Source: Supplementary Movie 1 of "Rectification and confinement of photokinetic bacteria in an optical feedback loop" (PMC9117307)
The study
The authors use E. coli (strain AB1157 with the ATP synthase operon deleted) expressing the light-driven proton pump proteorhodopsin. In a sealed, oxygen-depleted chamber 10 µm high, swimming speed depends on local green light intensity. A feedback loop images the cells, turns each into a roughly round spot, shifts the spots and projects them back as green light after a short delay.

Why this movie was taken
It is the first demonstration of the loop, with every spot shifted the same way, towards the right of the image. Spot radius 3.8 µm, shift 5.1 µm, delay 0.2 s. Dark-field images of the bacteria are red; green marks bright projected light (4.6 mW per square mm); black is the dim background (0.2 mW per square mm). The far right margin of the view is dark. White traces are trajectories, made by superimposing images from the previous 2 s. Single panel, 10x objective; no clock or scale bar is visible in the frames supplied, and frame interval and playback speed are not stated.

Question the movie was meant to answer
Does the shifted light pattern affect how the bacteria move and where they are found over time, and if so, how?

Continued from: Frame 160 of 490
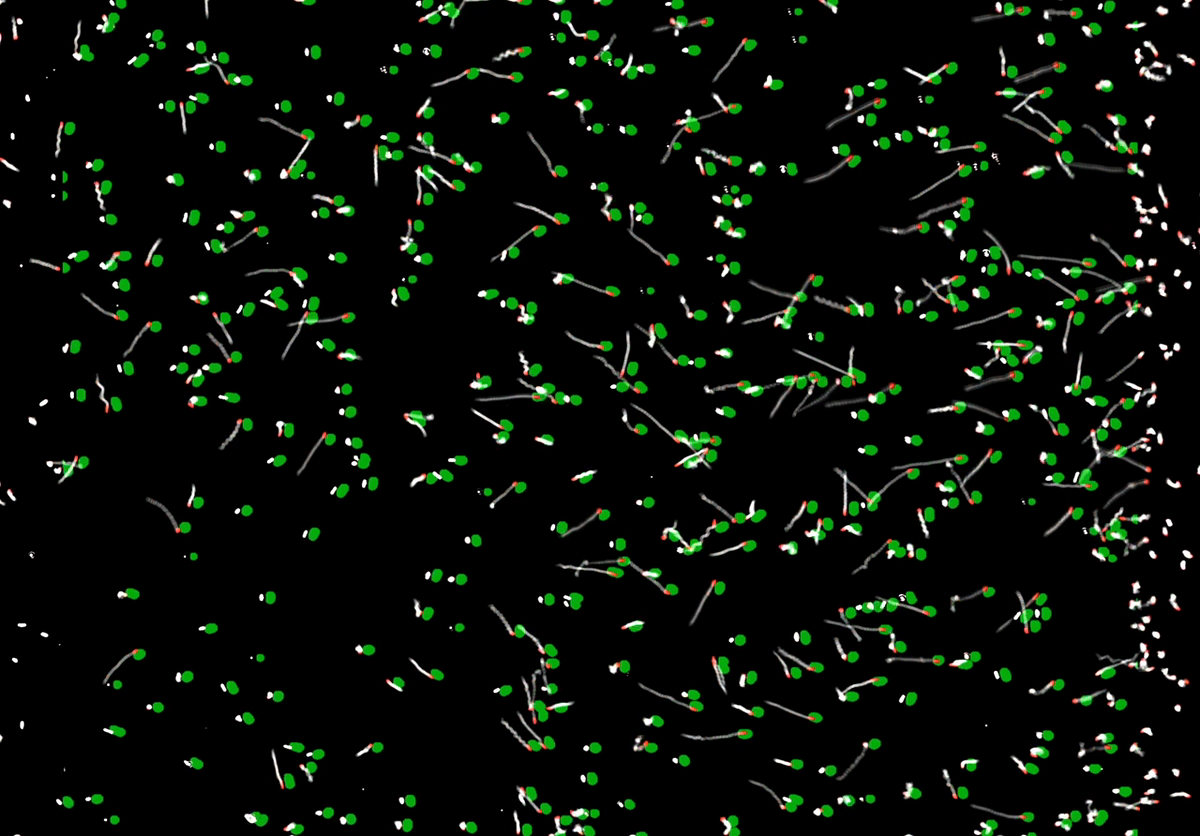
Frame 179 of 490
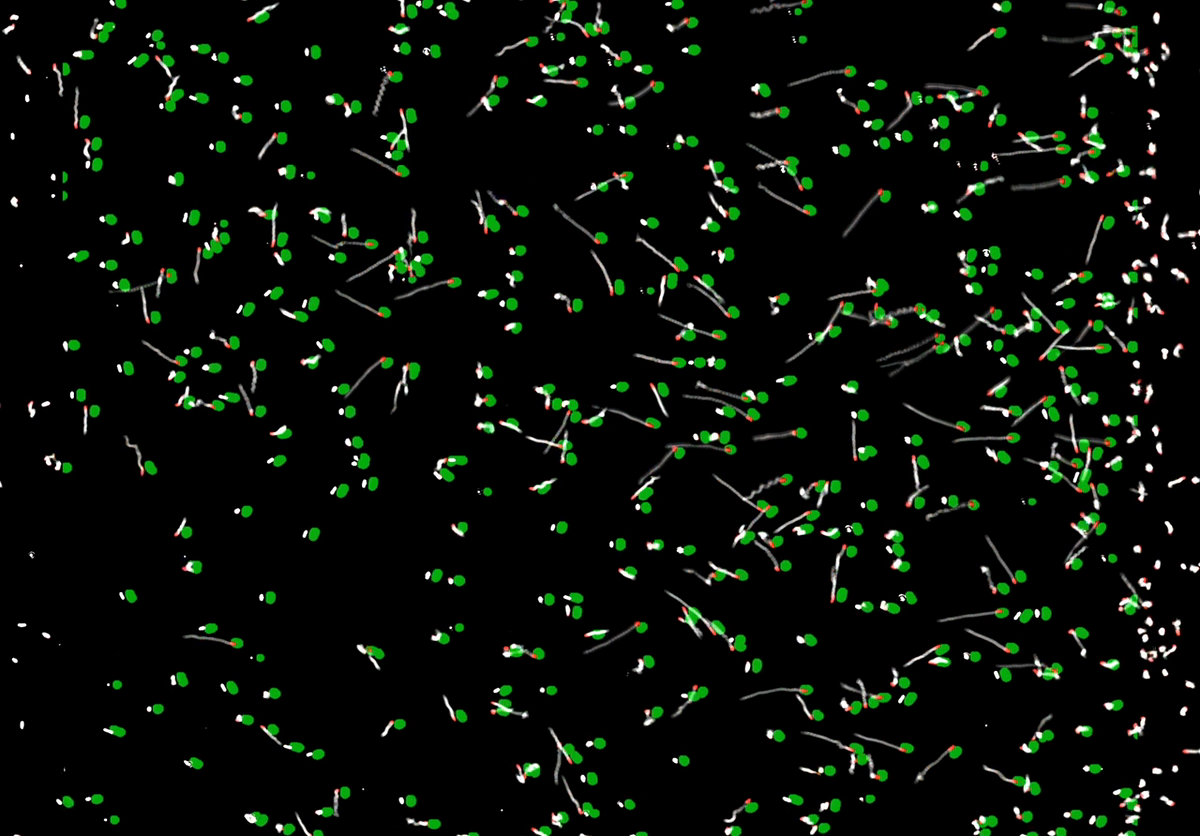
The loop now shows a swimmer gaining power, and a nearby cell shows that not every stop is due to light. The follower from the unlit left strip enters the lit field with a trace about half as long as a good runner's. It moves well inside at its spot, and its trace lengthens to nearly runner length, consistent with stronger proteorhodopsin pumping raising its proton motive force. A lower-left cell curves clockwise until it heads nearly straight down, holds about 12 µm/s for most of that turn, and then stops within about a second. Other downward swimmers keep moving at roughly 7 µm/s, so a brief sticking to the chamber wall explains the halt better than lost light alone.

In the right third, two wobbling runners keep pace side by side, up and to the right, while a cell nearby swims straight down at roughly 60% of runner speed without gaining rightward ground.

A few runners still cross the lower-left field, but most cells there hold position. The right margin shows no further gain over this short interval, although it stays well above its starting number.

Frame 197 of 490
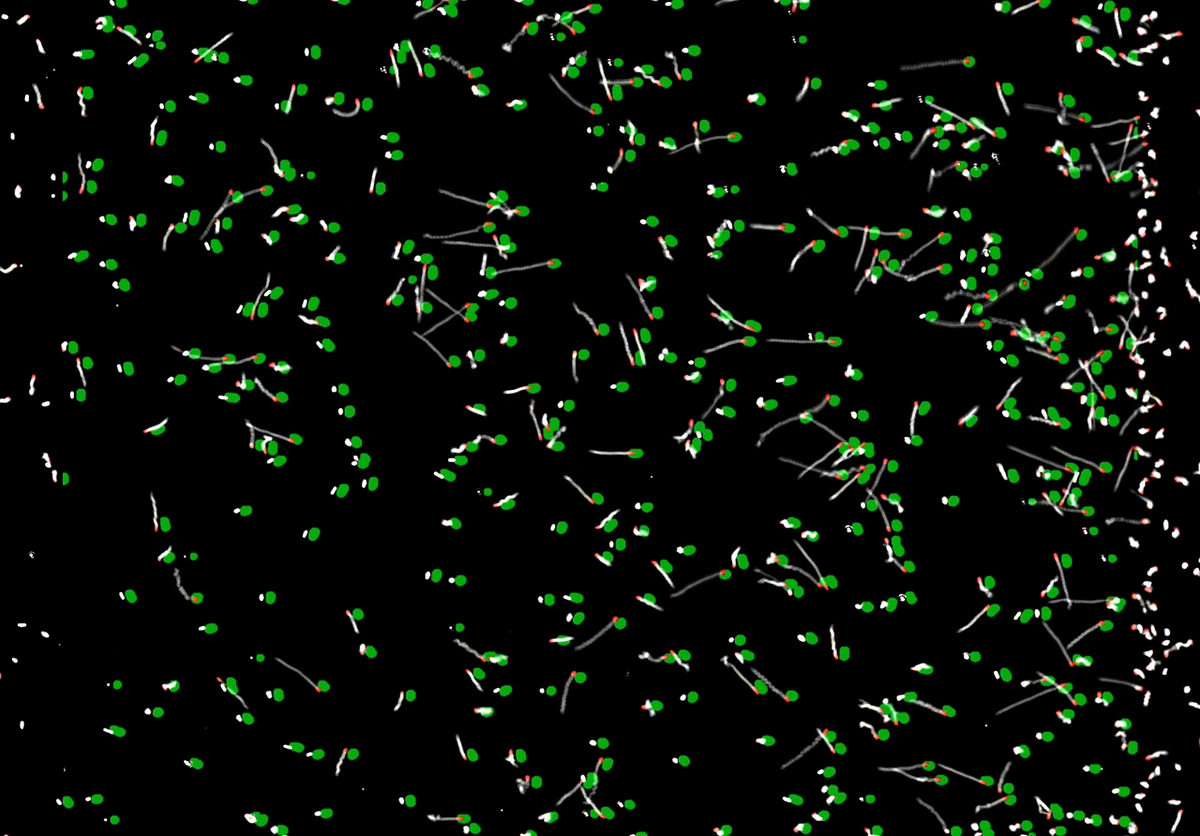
The loop keeps transporting cells through ordinary changes of heading, as long as a turn leaves them swimming broadly rightward. Right of centre in the upper half, two runners bend from down-right to nearly straight right. Both finish at their spots with traces as long as those of other good runners, so proteorhodopsin probably kept their motors powered. Both bends face the favoured direction, but an oblique runner close by keeps its up-right heading and full speed, so they are better read as random or wall-induced turns than as steering.

A straight runner near the top advances almost two trace lengths, while a zigzag swimmer at mid-height gains ground more slowly, again suggesting that propulsion geometry limits some powered cells.

Upstream, the upper half still sends long-traced runners toward mid-field, whereas few remain in the lower-left, so depletion is uneven. Several runners reach the unlit right margin, which now holds about 83 cells, nearly three times its starting number, most of the gain being along its inner edge. Yet the swimmers' mean rightward drift has eased to about 3.8 µm/s from its earlier peak, because fewer of them now head rightward; those that do are as fast as before.

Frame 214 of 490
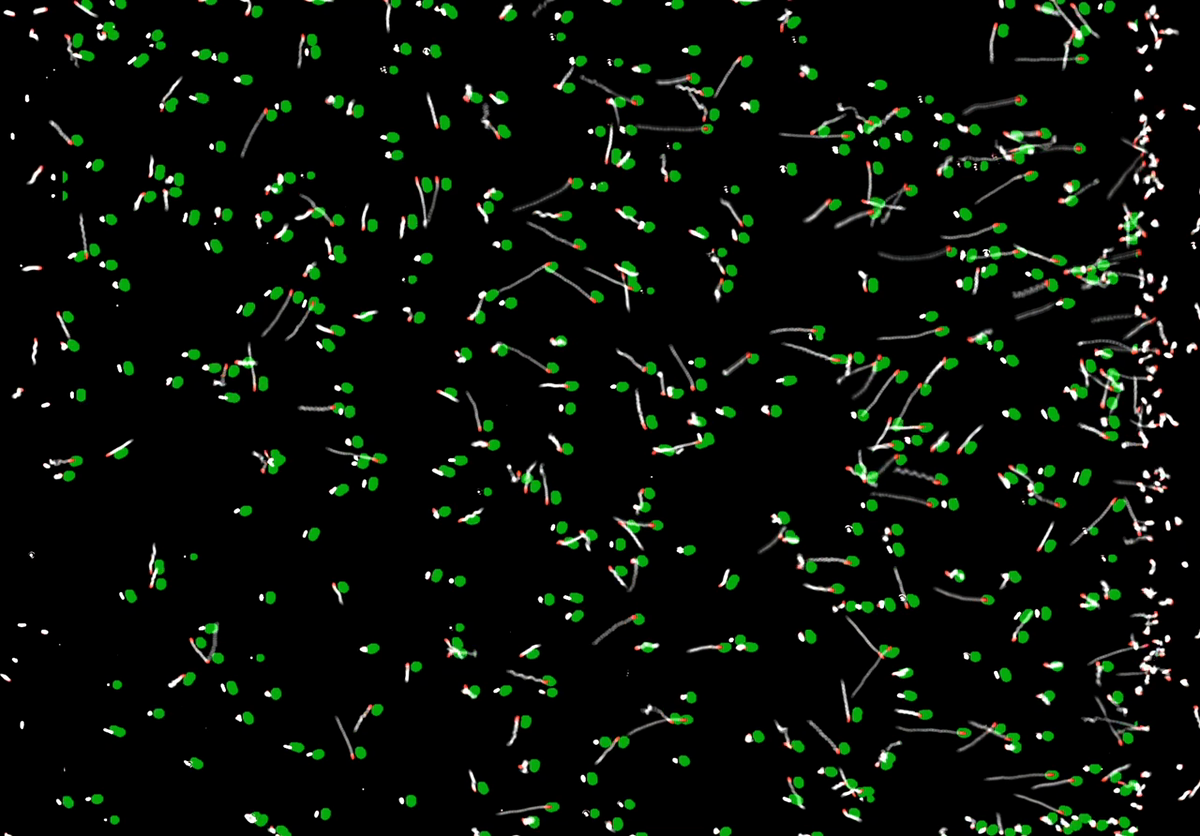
The mobile population is still being moved downstream, and the best runners hold a remarkably constant speed. One near the top and one above mid-height in the right half each travel nearly straight rightward for about 1.6 trace lengths (roughly 3 s) with little change in trace length, so proteorhodopsin pumping probably balances proton use at a steady proton motive force.

The penalty for turning looks graded. A lower-left runner steepens from down-right toward straight down, and its trace shortens by about a fifth, as expected if its motors lose light only partly. Right of centre, crossing runners fan out up-right, rightward and downward, showing no sign of mutual alignment.

The left strip still supplies an occasional swimmer, but the lower-left lit field is mostly cells beside unchanged spots, supporting a stuck or non-motile remainder. In the unlit right margin, compact-traced cells form denser patches along the inner edge, notably in the lower half. This suggests local trapping of arrivals, though a net gain over this interval is uncertain.

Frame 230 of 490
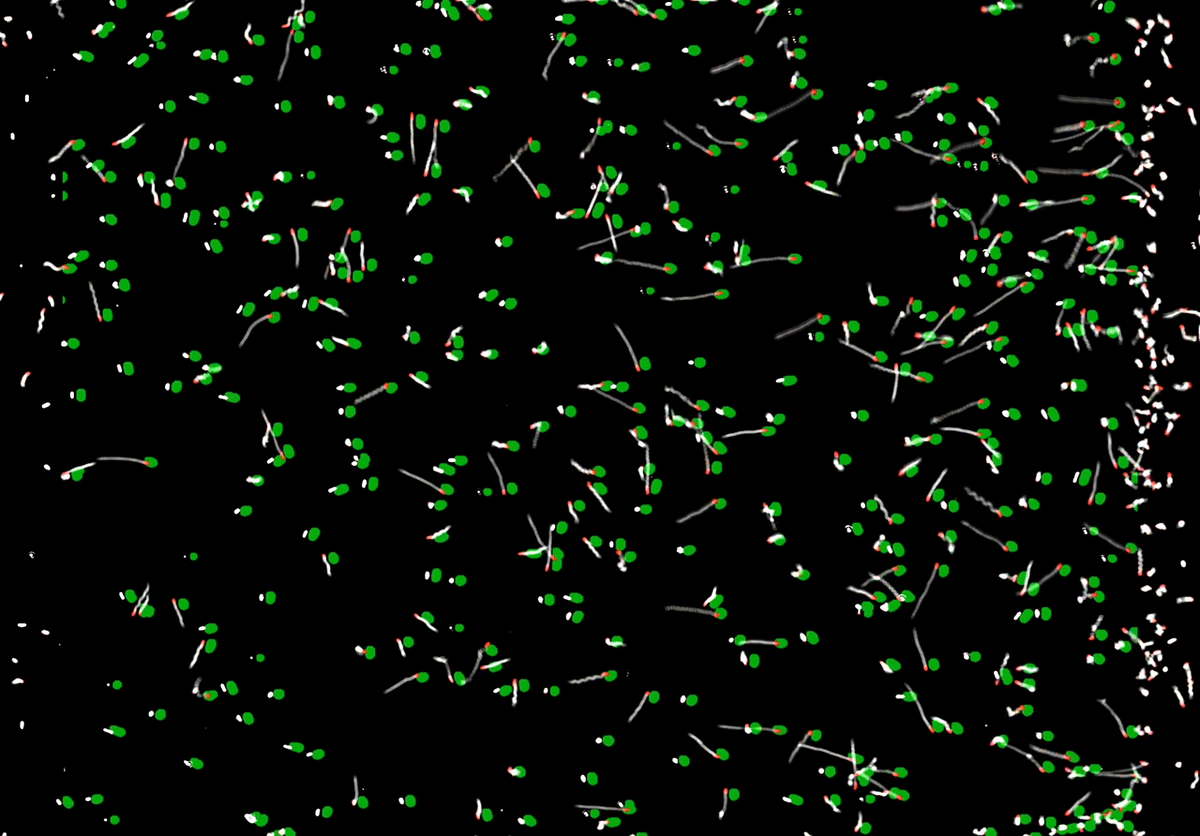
The light loop is still exporting runners, and individual cells again show power following light and heading. One swimmer entering from the unlit left strip at mid-height roughly doubles its trace length while travelling almost straight rightward with its spot. That fits stronger proteorhodopsin pumping rebuilding its proton motive force. The lower-left runner that was steepening now heads straight down, and its trace has shrunk to a little over half its former length, consistent with its spot falling beside it.

Sideways swimming still does not mean stopping: two neighbours in the upper left swim nearly straight up, side by side, with traces about three-quarters as long as those of good runners and no rightward gain. Dim light and residual proton motive force probably sustain them.

Several long rightward traces approach the upper right boundary. Beyond it most cells leave compact traces, though a few still swim, so the unlit margin slows cells without holding them all. A net gain there over this interval remains uncertain.

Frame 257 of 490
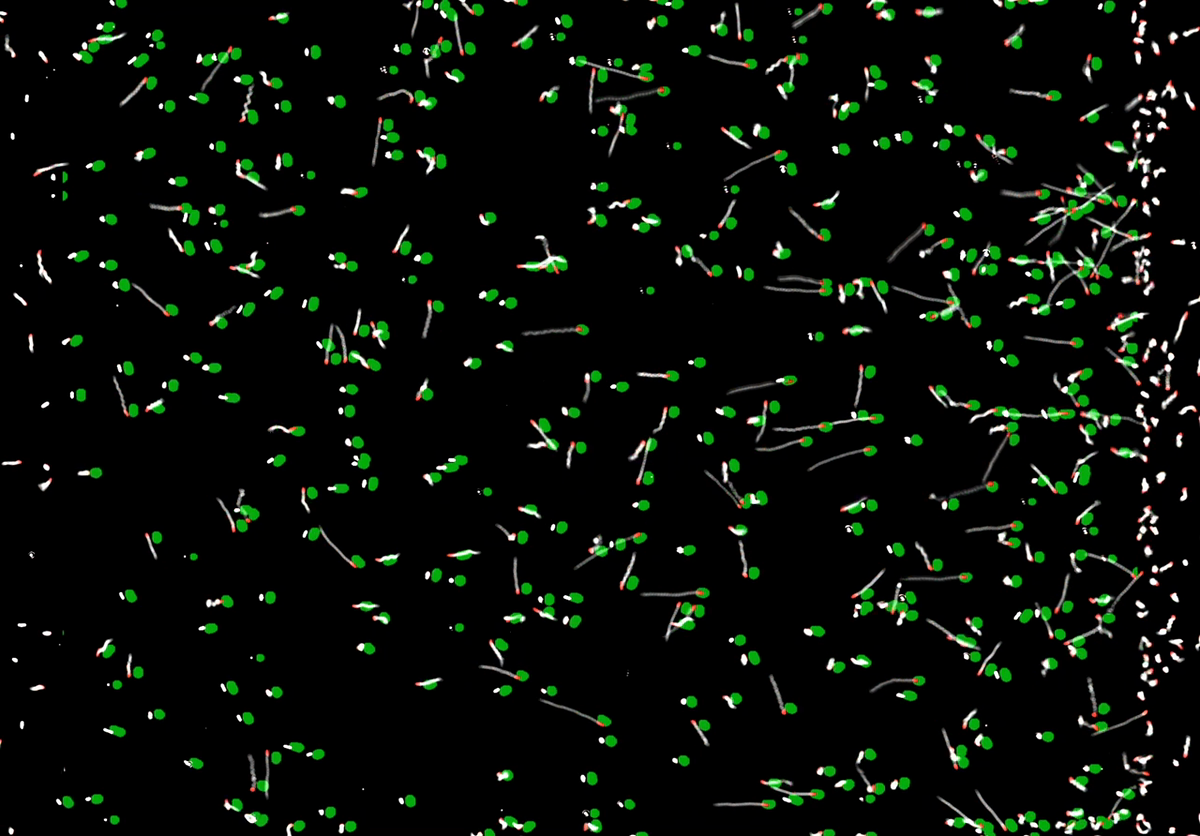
Runners gather at the downstream end of the lit field, where they begin to share light, even as net transport weakens. Just inside the upper right boundary, swimmers form a denser patch with overlapping spots and long traces that cross at many angles. There, a cell can probably be powered by a neighbour's spot whatever its own heading, so crowding may blur the link between heading and proton motive force. The crossing traces show no common alignment, and chance convergence could also contribute.

Across the lit field, leftward headings have doubled from about a tenth of swimming in the first third of the movie to a fifth, and the mean rightward drift has fallen to about 2.2 µm/s, under half its peak. Some of these cells swim back in from the unlit margin. Rightward swimmers remain nearly twice as fast as leftward ones, so the bias persists. Right of centre, two runners travel rightward side by side for nearly one trace length, with merged spots and little change in speed. By contrast, the mid-height swimmer that had entered from the left strip bends steeply downward, its trace shrinking to about two-thirds, as expected if turning cost it light.

The unlit right margin remains crowded, at about 93 cells, with mostly compact traces.

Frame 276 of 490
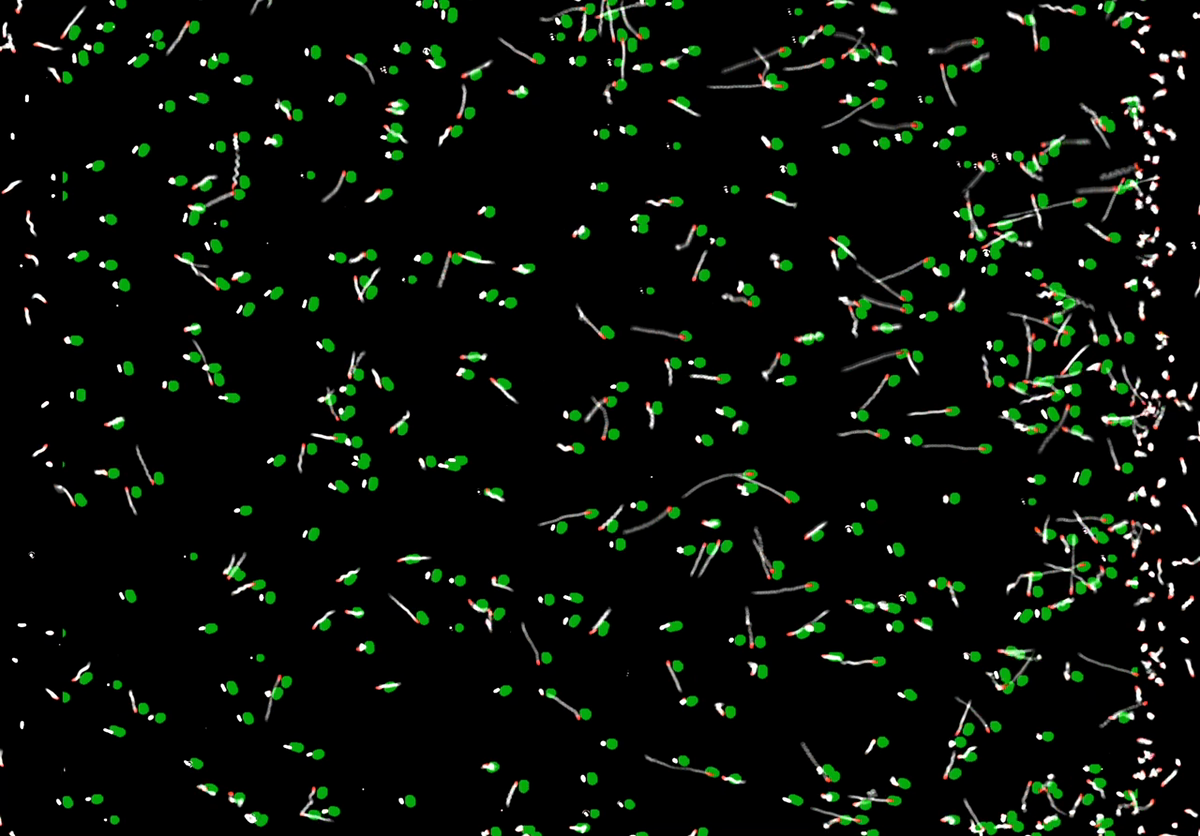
The crowd at the downstream end is dynamic rather than jammed, and it now sends cells back as well as outward. The patch inside the upper right boundary has loosened, with some runners, one of them wobbling, reaching the unlit margin. A broader patch now fills the mid-height stretch, and a smaller one lies below it. Inside both, overlapping spots accompany traces pointing in many directions, so shared light probably powers some cells regardless of heading. A similar knot of crossing traces forms at the top centre, far from the margin, which supports chance convergence as one contributor.

Isolated cells still show the bias. Runners near the top and right of centre advance roughly 1.7 to 2 trace lengths (about 4 s) at steady speed, consistent with a sustained proton motive force. A wobbling upper-left cell swims straight down, covering only about 60% of their distance with no rightward gain.

Leftward headings are now about as common as rightward ones. They swim at about 7 µm/s against 11.5 µm/s for rightward headings, so a mean rightward drift survives, but only near 1.3 µm/s. The margin holds about three times its starting number and gains little over this interval.

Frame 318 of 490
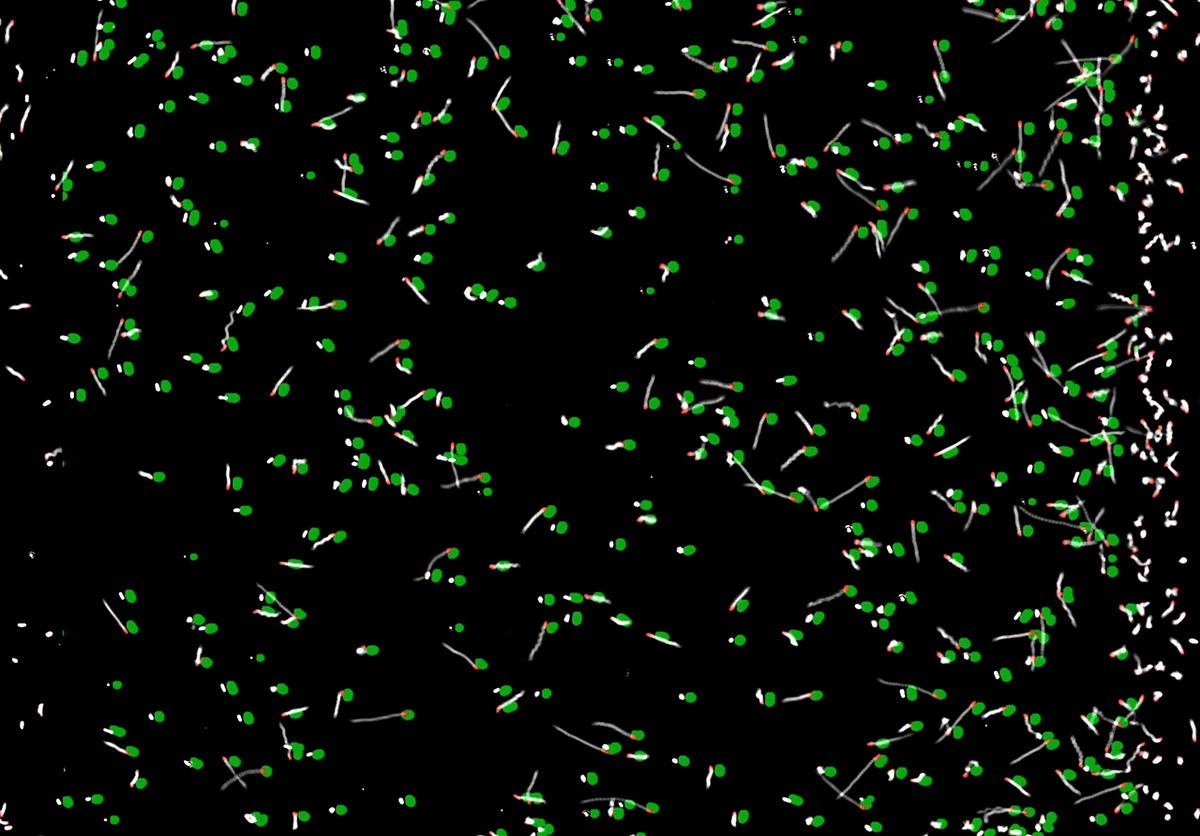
The loop still powers individual runners to the downstream end, but the population as a whole now barely moves that way. One runner shows the full sequence. Starting right of centre, it holds a nearly straight, slightly upward course at about 17 to 18 µm/s past the mid-height crowd and covers more than three trace lengths. On crossing into the unlit margin its trace shrinks by about a third, as expected if proteorhodopsin pumping weakens and the proton motive force falls. By contrast, the wobbling upper-left cell keeps swimming straight down at about 60% of runner speed, gaining nothing rightward.

Rightward and leftward headings are equally common, each about a quarter of swimming, and the mean rightward drift is near 1 µm/s. The movie shows cells swimming back from the margin into the lit field, so the slow return leftward probably offsets much of the fast outward flow.

The two kinds of crowd behave differently. The top-centre knot has dispersed, supporting chance convergence there, while the mid-height crowd near the boundary persists, looser and spread toward the margin. The margin itself shows no net gain.

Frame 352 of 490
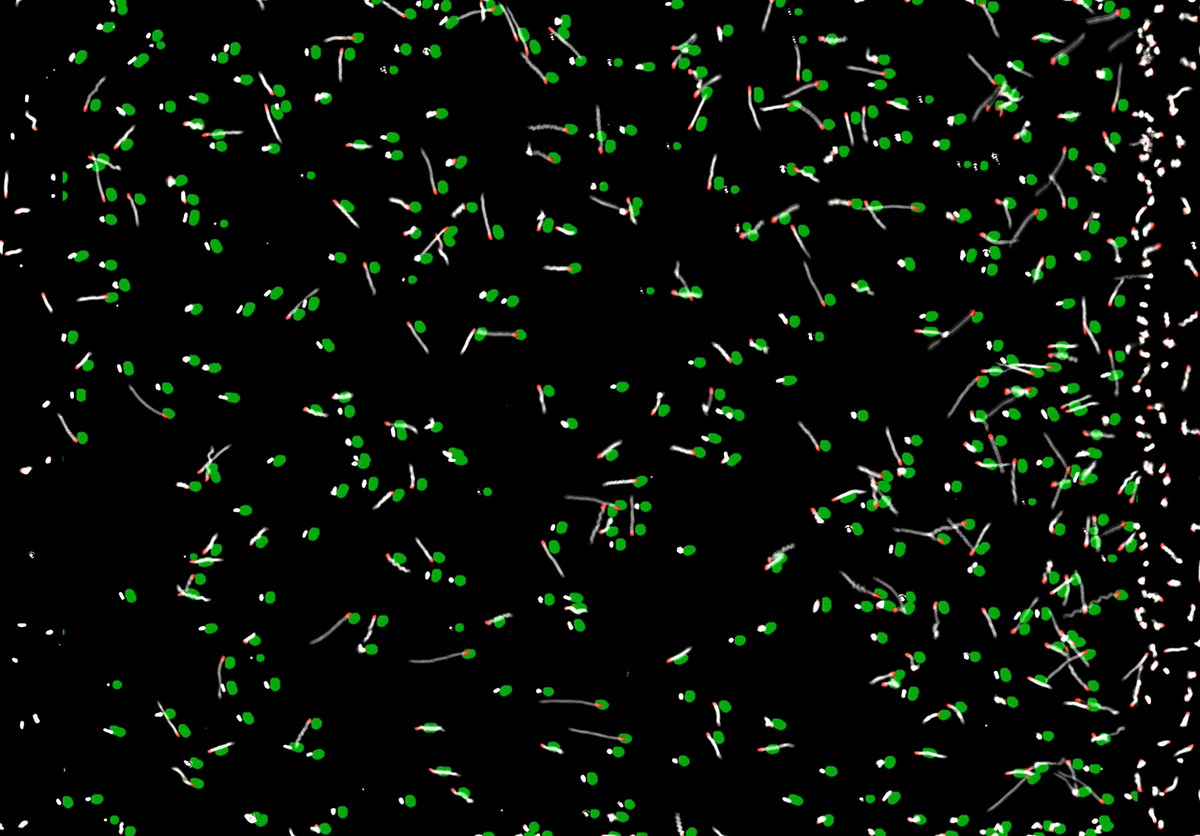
Transport along the lit field has come close to a standoff: crowds persist at the downstream end, but they no longer grow clearly. The mid-height crowd draws together again and a patch lies below it beside the boundary, yet the right third of the lit field as a whole holds no more cells than before. Leftward swimmers are now as numerous as rightward ones, so the mean rightward drift is only about 0.5 µm/s although rightward headings are still faster, about 10 against 7 µm/s. Overlapping spots and traces at many angles suggest that shared light may add to the loss of sorting inside the crowd.

Good runners still appear. One in the lower field holds a nearly straight rightward course for more than three trace lengths at steady speed, consistent with sustained proteorhodopsin pumping. Another crosses above the mid-height crowd and enters the unlit margin with a shortened trace, repeating the expected loss of proton motive force. A third curves counterclockwise from slightly down-right to up-right, showing that headings still drift freely.

The margin's inner edge remains packed with slow cells, close to the level it had reached earlier, as expected if arrivals and returns nearly balance.

